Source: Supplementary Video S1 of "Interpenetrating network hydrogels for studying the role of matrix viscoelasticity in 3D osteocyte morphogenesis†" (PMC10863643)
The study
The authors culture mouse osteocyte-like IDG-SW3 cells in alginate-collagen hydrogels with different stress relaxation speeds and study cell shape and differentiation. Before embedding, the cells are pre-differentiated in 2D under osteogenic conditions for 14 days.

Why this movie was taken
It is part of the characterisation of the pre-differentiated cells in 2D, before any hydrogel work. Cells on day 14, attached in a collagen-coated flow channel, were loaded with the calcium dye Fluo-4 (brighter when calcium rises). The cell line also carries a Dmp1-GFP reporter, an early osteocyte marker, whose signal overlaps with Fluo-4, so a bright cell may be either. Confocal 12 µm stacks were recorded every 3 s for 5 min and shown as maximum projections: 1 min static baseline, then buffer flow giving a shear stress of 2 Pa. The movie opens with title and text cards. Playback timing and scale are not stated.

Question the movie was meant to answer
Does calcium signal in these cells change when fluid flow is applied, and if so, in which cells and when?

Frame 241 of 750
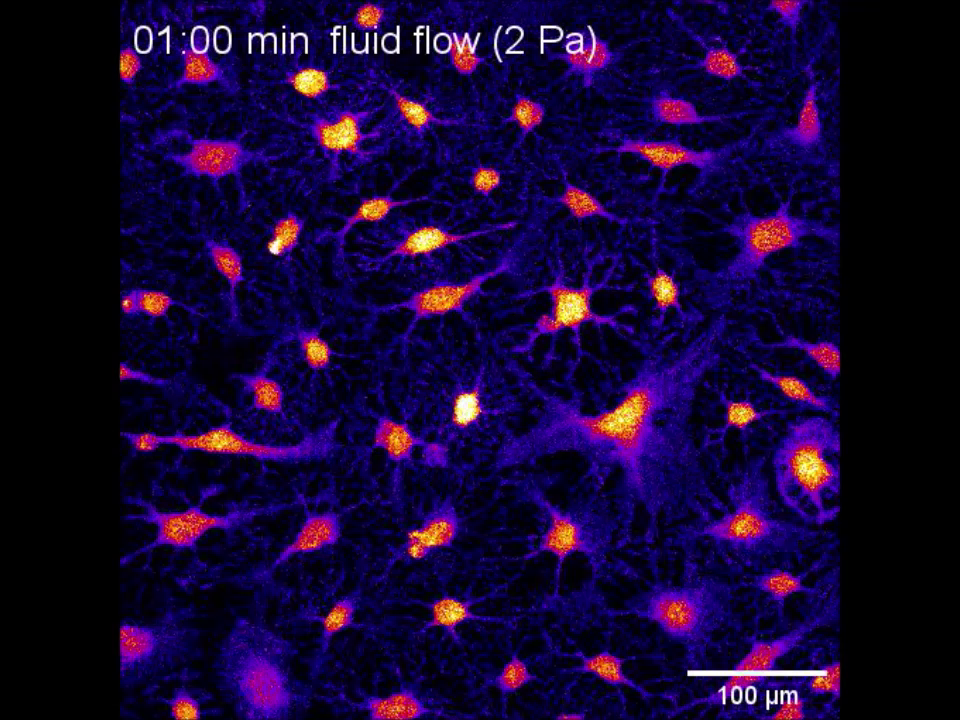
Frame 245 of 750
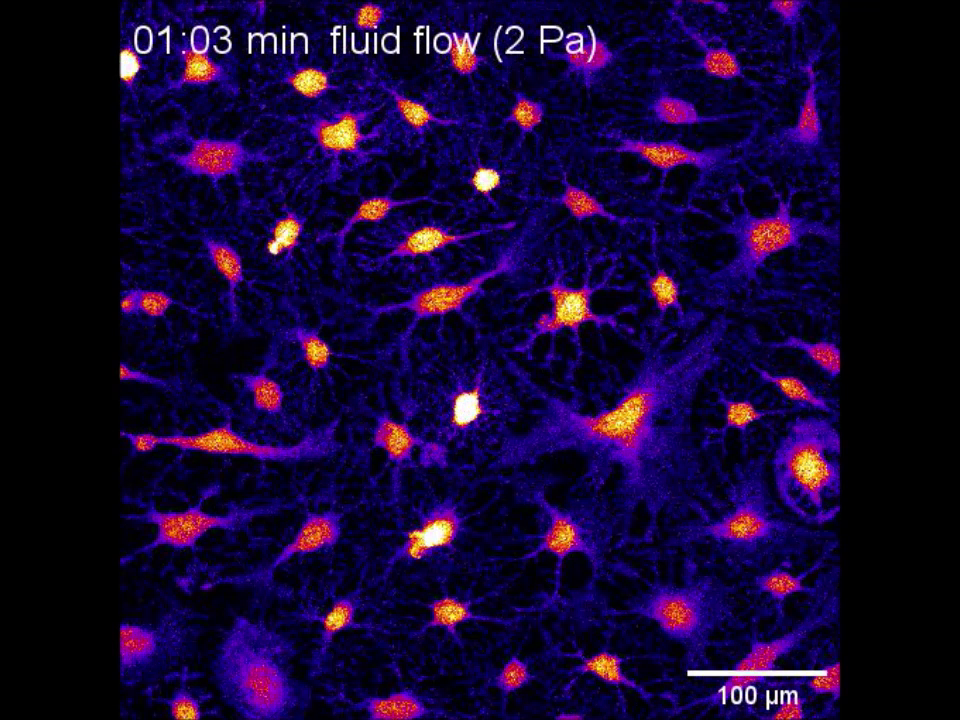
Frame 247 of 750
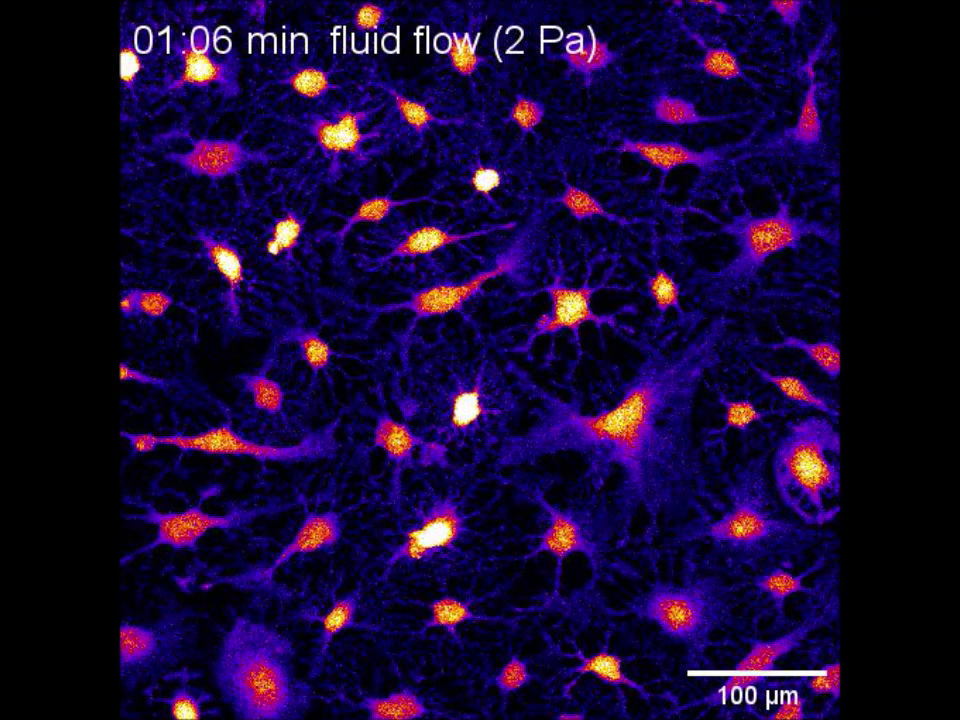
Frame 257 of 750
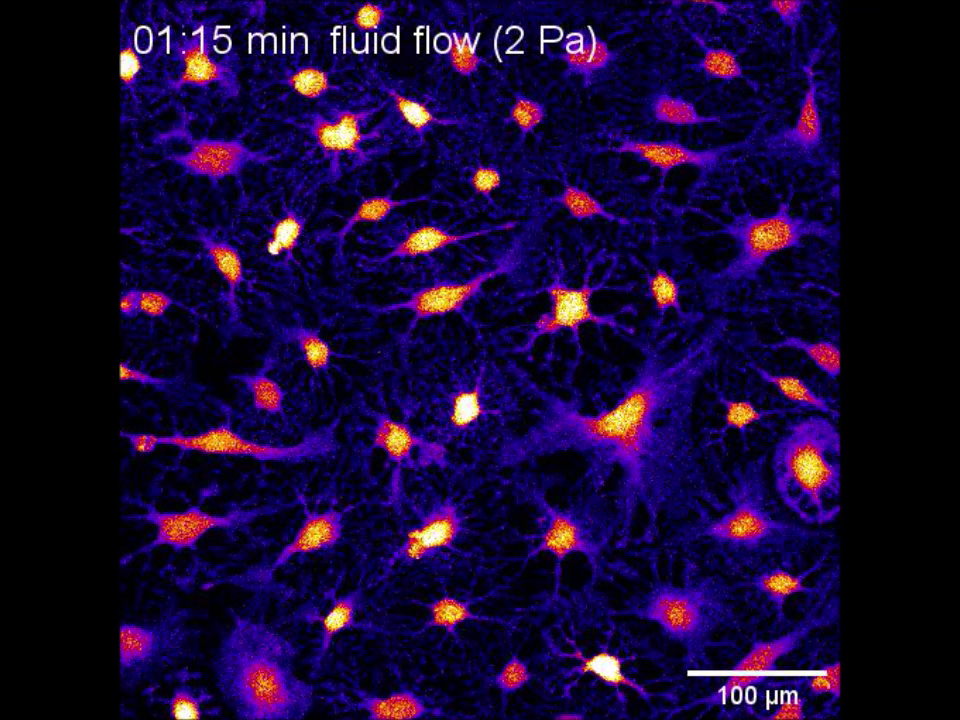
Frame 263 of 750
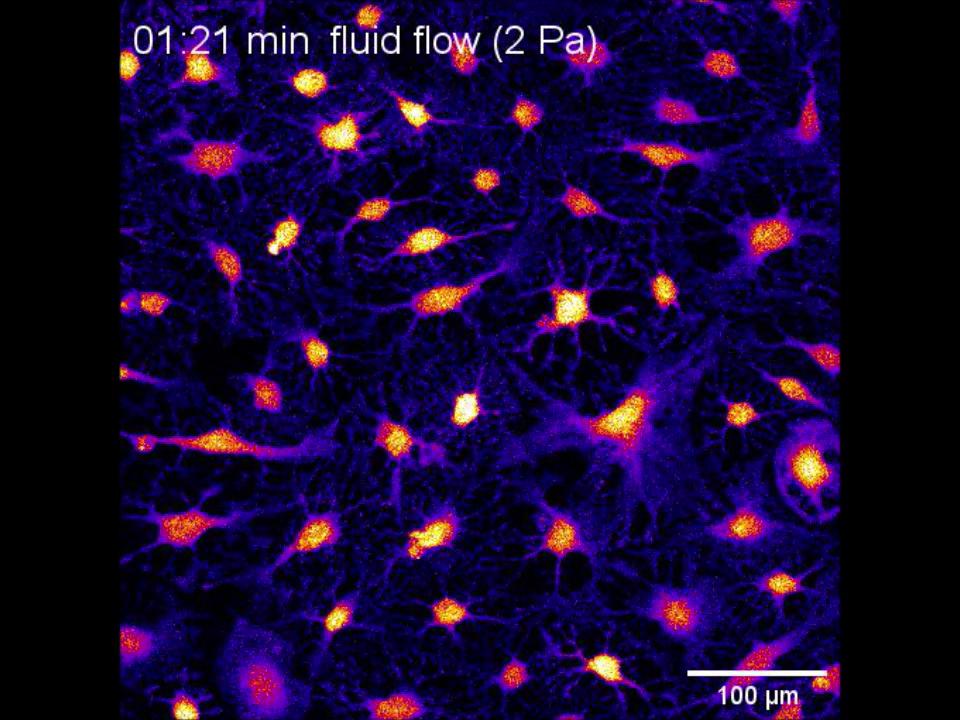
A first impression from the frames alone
The most osteocyte-like cell brightens over minutes instead of spiking. Seen: its body moves from moderately bright in the static minute to near saturation by about 04:06-04:30, then eases slightly, while the nearby fan-shaped cell stays about constant. Bleaching would dim it, and nearby steady cells argue against a global gain or focus change. A sustained calcium rise, for example store-operated or slow mechanosensitive entry, is an inference. Slow body thickening or rounding under drag, or a local focus change, could also raise a maximum projection. A tonic response in dendritic cells beside spikes in others would be a distinct mode.

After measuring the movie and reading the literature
Branched bone cell's late, slow calcium-like pulse
One many-branched bone cell brightened slightly when flow began, as some neighbours did, and three minutes later gave a separate slow pulse through body and branches, so it probably had a late calcium event rather than a steady climb.

The movie cannot prove calcium, flow as the cause, or any mechanism: it has no volume dye, no z-stack, no long static control and no stop of flow. What can be measured is one event in one cell of 31.

The central branched cell does brighten, and by 4:03-4:30 it stands highest relative to its own baseline. But it does not climb steadily, and the comparison cell is not constant. When flow starts the field shifts about one pixel, so I registered the field and each cell. Within about 20 s the cell gains 7-9% and holds it, creeping to about 11%. Near 3:50 a separate event begins, peaks at +22% at 4:06 and falls to +14% by the end.

The early part is not special. Seven of 31 cells are more than 5% up at 3:21-3:50, and the fan-shaped cell rises about 5% in its body. In raw display brightness the outer processes of the target do not share this plateau, so part of it may be movement or focus.

The late part is specific in time: the target steps 8.3%, while the other 30 cells average -0.6% with a maximum of +2.1%. That excludes gain, bleaching and field focus. Body and processes rise within 6 s of each other, the inner processes by about 13%, and the dark gaps between them barely change. This favours a whole-cell calcium transient (inference, about 75%). Against it, the half-maximum area grows from about 960 to 1040 pixels and body radius by 1.5%, so a shape change may contribute.

Late events as such are not unique. Four other cells make larger short-window steps after 2:30. The half-height duration, roughly 30-45 s, is long beside early spikes (median 16.5 s) but near their range (maximum 39 s).

The link to dendritic shape fails its main test. The target ranks second in branch count, and none of the other nine most-branched cells steps. Branch number does not predict the step (rho -0.27, p 0.15, 30 cells). It does correlate with a slightly higher late level (rho 0.45, p 0.012, uncorrected), which is only a lead.

The paper neither boxes nor describes this cell, but Fig. S6D already plots lasting offsets and late spikes under flow in the same line in gels. Another flow study reports rare non-returning signals. This is a new instance of known mixed kinetics. A long static control and a red calcium dye with a volume marker would settle it.

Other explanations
1. Steady tonic rise (store-operated or mechanosensitive entry) as a mode of dendritic cells: about 7%. For: plateau never returns to baseline before 4:00 and creeps up; excluding the target, branch number correlates with signal level at 4:03-4:30 (rho 0.45, p 0.012, n 30; one of four correlations tried, uncorrected). Against: the late rise is a discrete event; branch number does not predict the late step (rho -0.27, p 0.15, n 30); none of the other 9 most-branched cells shows it (0.978-1.015). Mechanism untested.
2. Thickening, rounding or contraction: about 13% for the late event. For: small area and radius growth; osteocytes contract after calcium rises (PMC5859015). Against: fine processes brighten with the body, and the summed body signal grows far more than the radius.
3. Local focus change: about 7% for the late event, about 45% for part of the early offset. For: dip and displacement at 1:03; slightly higher process contrast later. Against: 30 neighbours flat.
4. Gain, bleaching, splice or scaling: under 2% (other cells 0.994, SD 0.019).
5. Spontaneous calcium event not caused by flow: about 35%, compatible with the leading reading. 0 of 31 cells step above 1.05 in the static minute, but that minute is too short to exclude it.
6. Membrane damage or leak: under 5%; signal partly recovers, shape kept.

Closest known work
Nearest: PMC10863643 (source, opened): Fig. S6D plots lasting offsets and late spikes under flow in the same line in gels. Same: line, dye, flow, late timing. Differs: 3D, short late spikes, no branched-cell whole-body pulse.
PMC12649886, opened by passages: 5 min laminar flow in 3D Ocy454 cells; wave number and duration; fewer than 10 of 360 cell regions never return to baseline, read as possible membrane failure. Differs: other line, no link to shape.
PMC5859015, opened by passages: flow-induced calcium transients followed by actin contraction in MLO-Y4; repeated peaks in bone. Differs: no late slow event in one branched cell.
PMC7323988, opened by passages: time to respond recorded cell by cell under local shear. Differs: oscillating beam, Fura-2.
PMC6779475, opened by passages: Piezo1 as flow sensor; mechanism only.
Left as new: one slow late pulse across body and branches in one 2D cell.

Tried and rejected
Fixed regions: biased by the shift at flow onset; replaced by registration. Gain, bleaching, field focus: rejected for the late event by 30 cells. Halo from the body: gaps change little. Colour-table dependence: late step survives in luma, early plateau in outer processes does not. Branching as predictor of the late step: no. Spread from processes to body or the reverse: not resolved at 3 s. Positive control: same measurement finds the early spikes (half-widths 9-39 s, median 16.5 s, 10 cells, widened by clipping) and the 3:30 spike at 450,612. First S3 ratio discarded because the shift made baselines zero. My first draft said the zones peak at the same frame; they peak within 6 s. Searches without a closer match: checks.

